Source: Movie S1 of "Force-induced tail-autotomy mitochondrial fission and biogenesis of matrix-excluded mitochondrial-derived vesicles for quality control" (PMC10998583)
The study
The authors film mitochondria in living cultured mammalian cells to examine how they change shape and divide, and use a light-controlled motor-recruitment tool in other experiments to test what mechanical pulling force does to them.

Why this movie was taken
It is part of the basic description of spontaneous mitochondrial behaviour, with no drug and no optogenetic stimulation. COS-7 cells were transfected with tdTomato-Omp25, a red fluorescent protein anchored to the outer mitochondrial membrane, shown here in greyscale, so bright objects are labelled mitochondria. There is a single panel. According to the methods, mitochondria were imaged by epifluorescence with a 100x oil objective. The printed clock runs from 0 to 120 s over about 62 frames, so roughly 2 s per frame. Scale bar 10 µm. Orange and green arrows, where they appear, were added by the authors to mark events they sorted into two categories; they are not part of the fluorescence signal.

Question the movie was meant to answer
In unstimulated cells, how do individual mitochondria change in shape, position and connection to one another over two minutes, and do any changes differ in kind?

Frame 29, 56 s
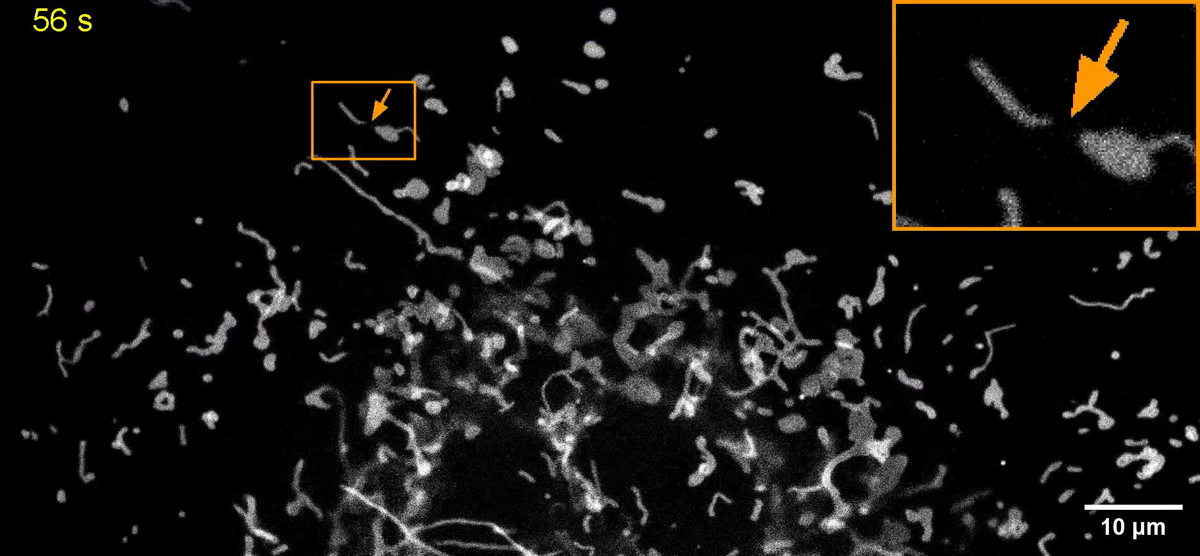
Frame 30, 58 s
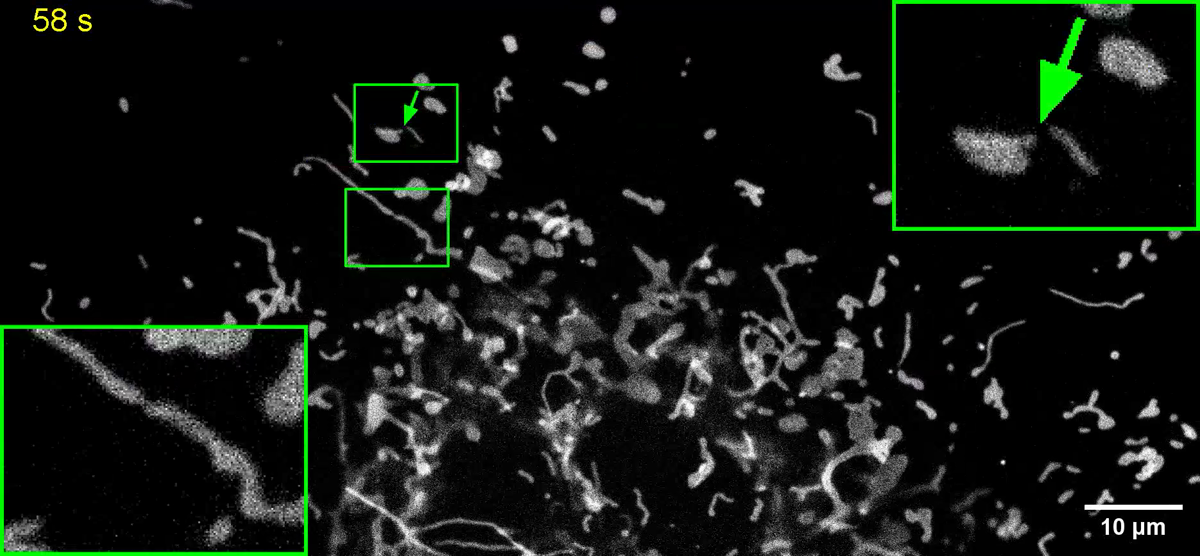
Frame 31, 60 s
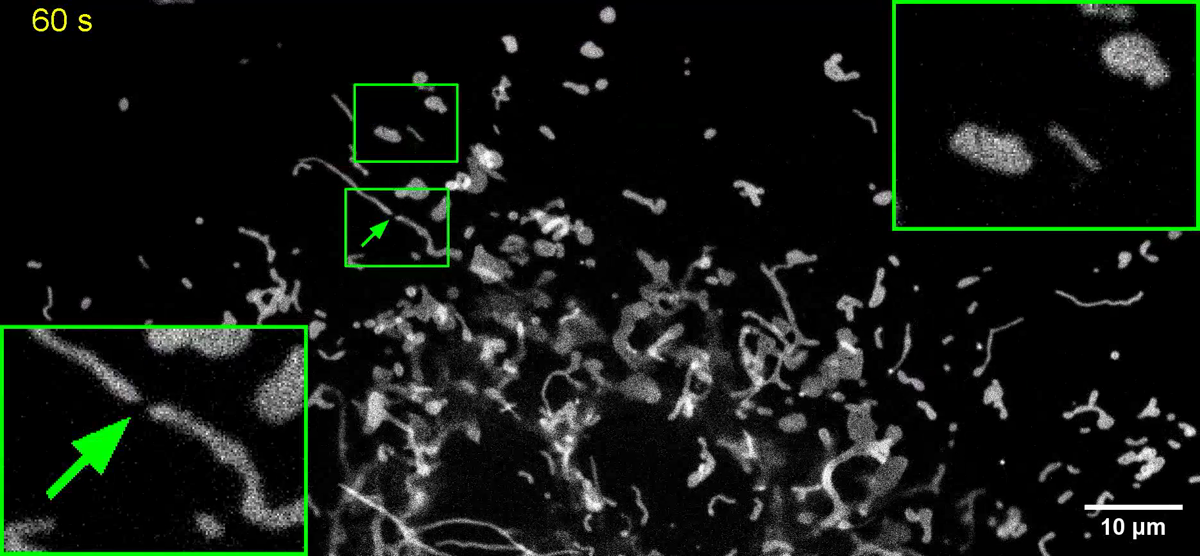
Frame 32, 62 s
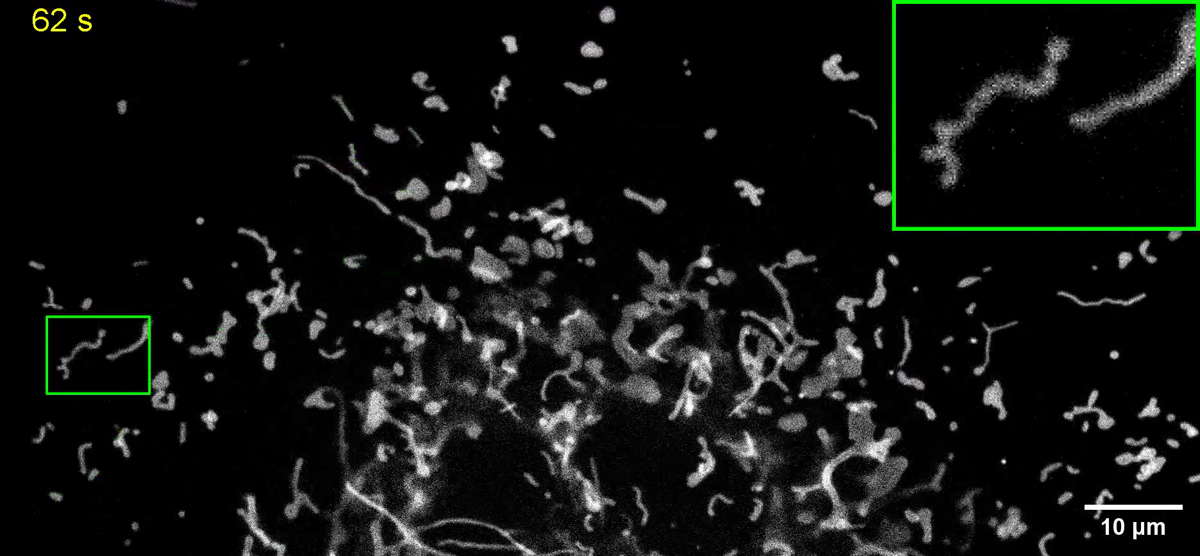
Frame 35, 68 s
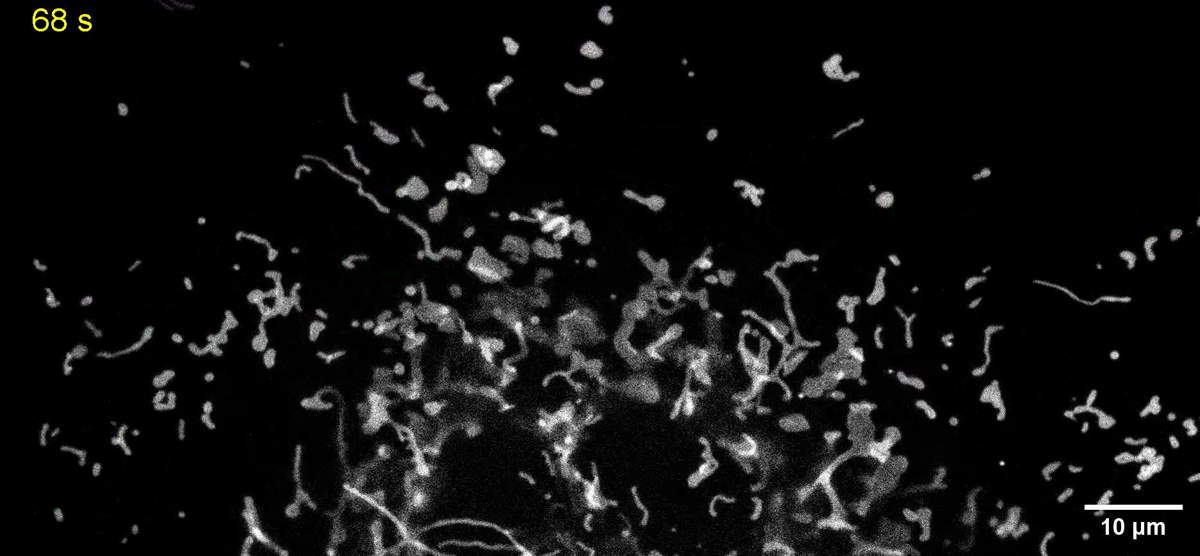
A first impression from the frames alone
A pull-type break is followed within 2 s by a local-type break on the opposite side of the same mitochondrion. Seen: by 52-54 s the arm and the opposite thin tubule lie almost in one line across the top of the broad body, and the body hangs to one side with its upper part brighter at 52 s. The arm parts by 56 s, the opposite tubule then arches as if slack, and by 58 s it is separate, leaving a stub that the body absorbs by 60 s. Inference: arm, body and tubule may have carried one tension line, and sudden loss of tension on one side may have let a partly assembled constriction on the other side close. If so, the two categories of division can be mechanically coupled rather than independent. Coincidence, or parting of a merely overlapping tubule, remains possible.

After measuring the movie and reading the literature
Paired mitochondrial break undoes a recent attachment
One mitochondrion lost a stretched arm and, about 2 seconds later, a thin thread on its other side, but that thread was a separate mitochondrion that had joined it only about 40 seconds earlier, and this single case gives no good evidence that the first break caused the second.

What cannot be tested comes first: these files hold one outer-membrane label at 2 s, so neither fusion nor the cause of either break can be shown. Everything below rests on one paired event in one mitochondrion.

The two breaks are there. A broad mitochondrion loses its stretched left arm between frames 28 and 29 and the thin tubule on its right between frames 29 and 30; a stub left on the body is gone by frame 31. The authors marked both.

History changes the reading. In all seven frames before contact the right tubule is a free thread lying beside the body. It joins in frame 8, about 14 s, and stays for about 42 s. It leaves with 52% of its former signal, while body plus arm ends 9% brighter, at every threshold tried. This favours temporary fusion with material left behind. It does not prove it: the gain covers only part of the loss, a neighbour also rose 3-5%, and a thread lying across the body and tearing remains possible at about 25%.

The evidence for released tension is thin. The tubule was arched soon after attaching. Its outer part bent down from frame 25 to frame 28, before the arm broke, and hardly moved across the break. Closer to the body it arched about 1 px more across the break, which is in the direction the first reader described but tiny. The body moved about 0.06 µm as the arm broke, and about 0.2 µm in the next step, when the tubule parted. Faster movement could have been missed.

Counts do not help the coupling idea. Of three arm breaks examined here, one was followed by a second break, but the other two bodies had no opposite tubule to lose. In Movie 2 the one two-armed body scored lost an arm while its opposite stub seemed to withdraw. An attachment lasting 42 s has about a 5% chance of ending in any one frame, and the pairing was chosen afterwards, so chance is adequate but not demonstrated.

SI Fig. S1A shows both arrows at 58 s and, at 0 s, the thread still apart. The passages read do not link the breaks. Successive fusion-fission and fission-fission on one mitochondrion are known (PMC3359327).

Verdict: observation confirmed, coupling unsupported at about 7%. What remains is modest: one marked non-autotomy fission in this movie undoes an attachment made 42 s earlier. Matrix photoactivation with Drp1 and ER labels below 0.5 s, over many two-armed mitochondria, would decide.

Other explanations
1. Overlap: the thread lay on the body's upper rim and was never continuous with it. Probability 0.25. FOR: bright rim and one line through arm, rim and tubule in frames 26-27; incomplete signal balance. AGAINST: about half the thread's signal does not leave with it, and no separate piece is seen on the body later.
2. Mechanical coupling by release of tension. Probability 0.07. FOR: order and 2 s gap, near-alignment at frame 27, about 1 px more arching near the body across the break. AGAINST: most bending came before the break; body moved only about 0.06 µm across it; tubule's far end looks free; 0 of 1 two-armed body in Movie 2. Motion within the 2 s gap is unseen.
3. Common cause: one pull or cytoskeletal event strains both junctions. Probability 0.08. FOR: arm and tubule both changed shape in the preceding frames. AGAINST: force, ER and Drp1 are not imaged.
4. Artefact of splicing, drift or bleaching: below 0.02. The remainder is unassigned.

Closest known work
Nearest opened: PMC3359327 (passages). SAME: fusion then fission and fission then fission on one mitochondrion within tens of seconds in HeLa and MEF; Fi-Fi fraction 0.18 measured, 0.12 in its Monte Carlo model. DIFFERS: 15 s sampling in its examples, no pull/local classes, no tension idea. LEFT AS NEW: only the coincidence of an arm break with the undoing of an attachment, n = 1.
PMC10998583 (source, opened in part): both breaks marked, no link stated.
PMC9626967 (review, passages): kiss-and-run fusion with content exchange, citing Liu et al. 2009 (PMC2771091, NOT opened).
PMC11617631 (passages): membrane-tube fission driven by tension; no cells, no paired breaks.
PMC12778047 (abstract only): nonlocal tension gradients and scission; a lead only.

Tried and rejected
Separating arm, body and tubule by morphological opening gave unstable parts where the coloured box crosses the tubule; only its body centroid is used. Skeleton lengths were spoiled by box lines. Photometry repeated at four thresholds with a neighbour: result held, but balance is incomplete and the neighbour could be isolated in only 1-3 late frames. My earlier 'no recoil, no change in shape' was too strong and is narrowed. A repeat in Movie 2 was not found. A search for tension release causing nearby fission gave no match.

